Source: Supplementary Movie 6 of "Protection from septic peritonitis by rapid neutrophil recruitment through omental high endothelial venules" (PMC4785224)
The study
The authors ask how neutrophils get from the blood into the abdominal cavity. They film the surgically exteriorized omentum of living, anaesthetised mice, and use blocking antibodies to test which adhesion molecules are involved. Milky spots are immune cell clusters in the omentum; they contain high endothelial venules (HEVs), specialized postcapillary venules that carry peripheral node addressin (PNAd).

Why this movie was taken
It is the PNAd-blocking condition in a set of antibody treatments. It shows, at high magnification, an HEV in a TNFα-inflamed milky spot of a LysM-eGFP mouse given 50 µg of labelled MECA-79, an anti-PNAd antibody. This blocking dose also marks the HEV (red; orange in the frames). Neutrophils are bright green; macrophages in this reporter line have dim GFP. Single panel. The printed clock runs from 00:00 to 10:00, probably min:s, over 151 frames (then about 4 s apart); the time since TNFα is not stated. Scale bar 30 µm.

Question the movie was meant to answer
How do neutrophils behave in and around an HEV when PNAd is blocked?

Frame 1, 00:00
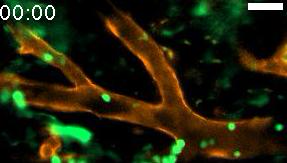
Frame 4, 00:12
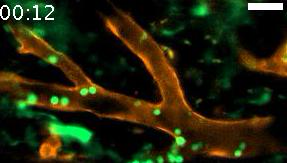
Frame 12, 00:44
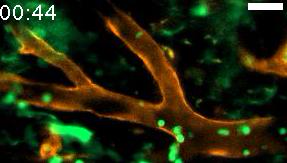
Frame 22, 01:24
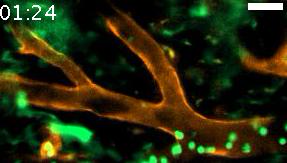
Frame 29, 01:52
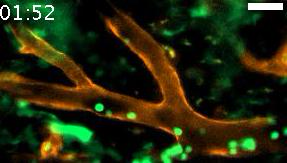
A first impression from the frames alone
The dim slow crawlers may be GFP-low monocytes rather than neutrophils. Seen: most of the slowest, longest-travelling cells (side limb, trunk interior, lower limb) are clearly dimmer than the rollers and often irregular. The corner cell is the bright exception. Known: LysM-eGFP also marks monocytes at lower intensity, and patrolling monocytes crawl for long periods on endothelium without needing flow. Inference: part of the 'crawling despite PNAd block' could come from a second cell type that uses different adhesion rules. Defocus could also make a neutrophil dim, and the side-limb cell brightens at the far wall.

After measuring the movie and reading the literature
Dim crawling cells are not clearly another type
Some slow cells in this vessel look dim, but two of the four followed change brightness three- to five-fold as they move along the vessel wall, and equally dim slow cells appear in one movie where only neutrophils are labelled, so brightness here cannot identify a second cell type.

The reader asked whether the faint, slow cells in a PNAd-blocked omental HEV are monocytes, since monocytes in LysM-eGFP mice carry less GFP than neutrophils. The deciding tests, Ly6G label and a z-stack, do not exist for this movie. What follows can only say whether brightness is a usable guide.

The faint cells are real. One crawls along the side limb at roughly 8 um/min, one drifts along the trunk, and two linger in the lower limb. In two of these four, brightness is not stable. The trunk cell starts near 35 units in the vessel interior, reaches about 159 at the side wall, and fades again. The side-limb cell loses more than half its signal in mid-vessel and recovers at the opposite, sharply imaged wall; its blue-channel signal follows the local wall signal (rho 0.89, one cell). The trunk cell attains the corner cell's blue level; the side-limb cell reaches only about 81 against 100-115. The lower-limb pair could not be tested, because bright cells pass them.

The simplest inference is that a cell on the near or far face of a wide vessel is only partly inside the imaged layer. This is not demonstrated. Spot width did not track brightness, and the corner cell stayed bright well away from the side wall (rho +0.75).

Dimness is not clearly tied to slowness: 16 of 45 slow tracks and 29% of 312 fast detections were dim (p=0.16). Removing seven wall or extravascular slow tracks by hand leaves 10 of 38, though the fast set was not cleaned likewise. The slow median is lower (105 against 144), so a weak trend in the reader's direction remains.

The best control is the paper's E-selectin movie in Ly6G-tdTomato mice, where label should be confined to neutrophils. There 26% of 153 slow tracks are dim, with ragged, faint, stationary shapes. Blockade, fluorophore and frame rate differ, so this shows that neutrophils can look this way, not that the Movie 6 cells are neutrophils.

The monocyte idea rests on sound background: LysM-eGFP gives GFP-mid monocytes, and patrolling monocytes move at similar speeds. Neutrophil crawling overlaps in pace and upstream motion, and GFP-high granulocytes are cited as outnumbering GFP+ monocytes 50 to 1 in blood.

The source paper does not discuss luminal monocytes in the passages read. Its pie chart gives one rolling and one crawling cell under PNAd blockade, fewer than this film shows. I judge the dim-bright contrast probably optical, with the side-limb cell the likeliest exception.

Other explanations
(1) GFP-mid monocytes crawling on the wall, for at least one of the four: about 15-20%. For: LysM-eGFP gives GFP-high neutrophils and GFP-mid inflammatory monocytes; patrolling monocytes move about 9-17 um/min in venules, with or against flow, the side-limb cell about 8; it stays below corner-cell blue intensity. Against: large swings within 2 of 4 cells, bright slow cells, dim fast cells, dim slow cells in the Ly6G reporter; neutrophil crawling is also slow and includes upstream motion; a 50:1 excess of GFP-high granulocytes over LysM-eGFP+ monocytes in blood is cited in a check. (2) Extravascular cells above or below the vessel: about 10%; the frame 78-151 cell at the upper limb margin is outside. (3) Wall noise: explains at least 6 of 16 dim automatic tracks, not the four named cells, which are visible over many frames.

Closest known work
Nearest: PMC3368782 (opened): LysM:eGFP flow cytometry separates GFP-high neutrophils from GFP-mid inflammatory monocytes; same premise, but in brain with antibody gating, not intraluminal brightness. PMC5742122 (opened): review of monocyte patrolling speed, direction and LFA-1 need, and its likeness to neutrophil crawling; other vessels. PMC4336748 (opened): LysM-eGFP in retina, cites the 50:1 ratio. PMC11196655 (opened): LysM-eGFP neutrophils and MECA-79 in omental HEVs; no monocyte analysis in the passages read. PMC4785224 (source, opened). What is left as new: only the caution that brightness in this movie does not sort crawlers by type.

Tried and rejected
First low-threshold tracking was dominated by wall noise and the clock text and was replaced. Spot width as a focus measure gave no relation (rho -0.05). Distance to the side wall gave mixed signs: trunk -0.74, side limb -0.38, corner cell +0.75; the lower-limb tracks gave +0.36, +0.47 and +0.70 but are contaminated by passing or lost cells. Movies 2, 3 and 4 were not quantified. Searches for LysM-GFP monocyte crawling in HEVs found no direct match. A re-test with the fast set cleaned like the slow set was not run.

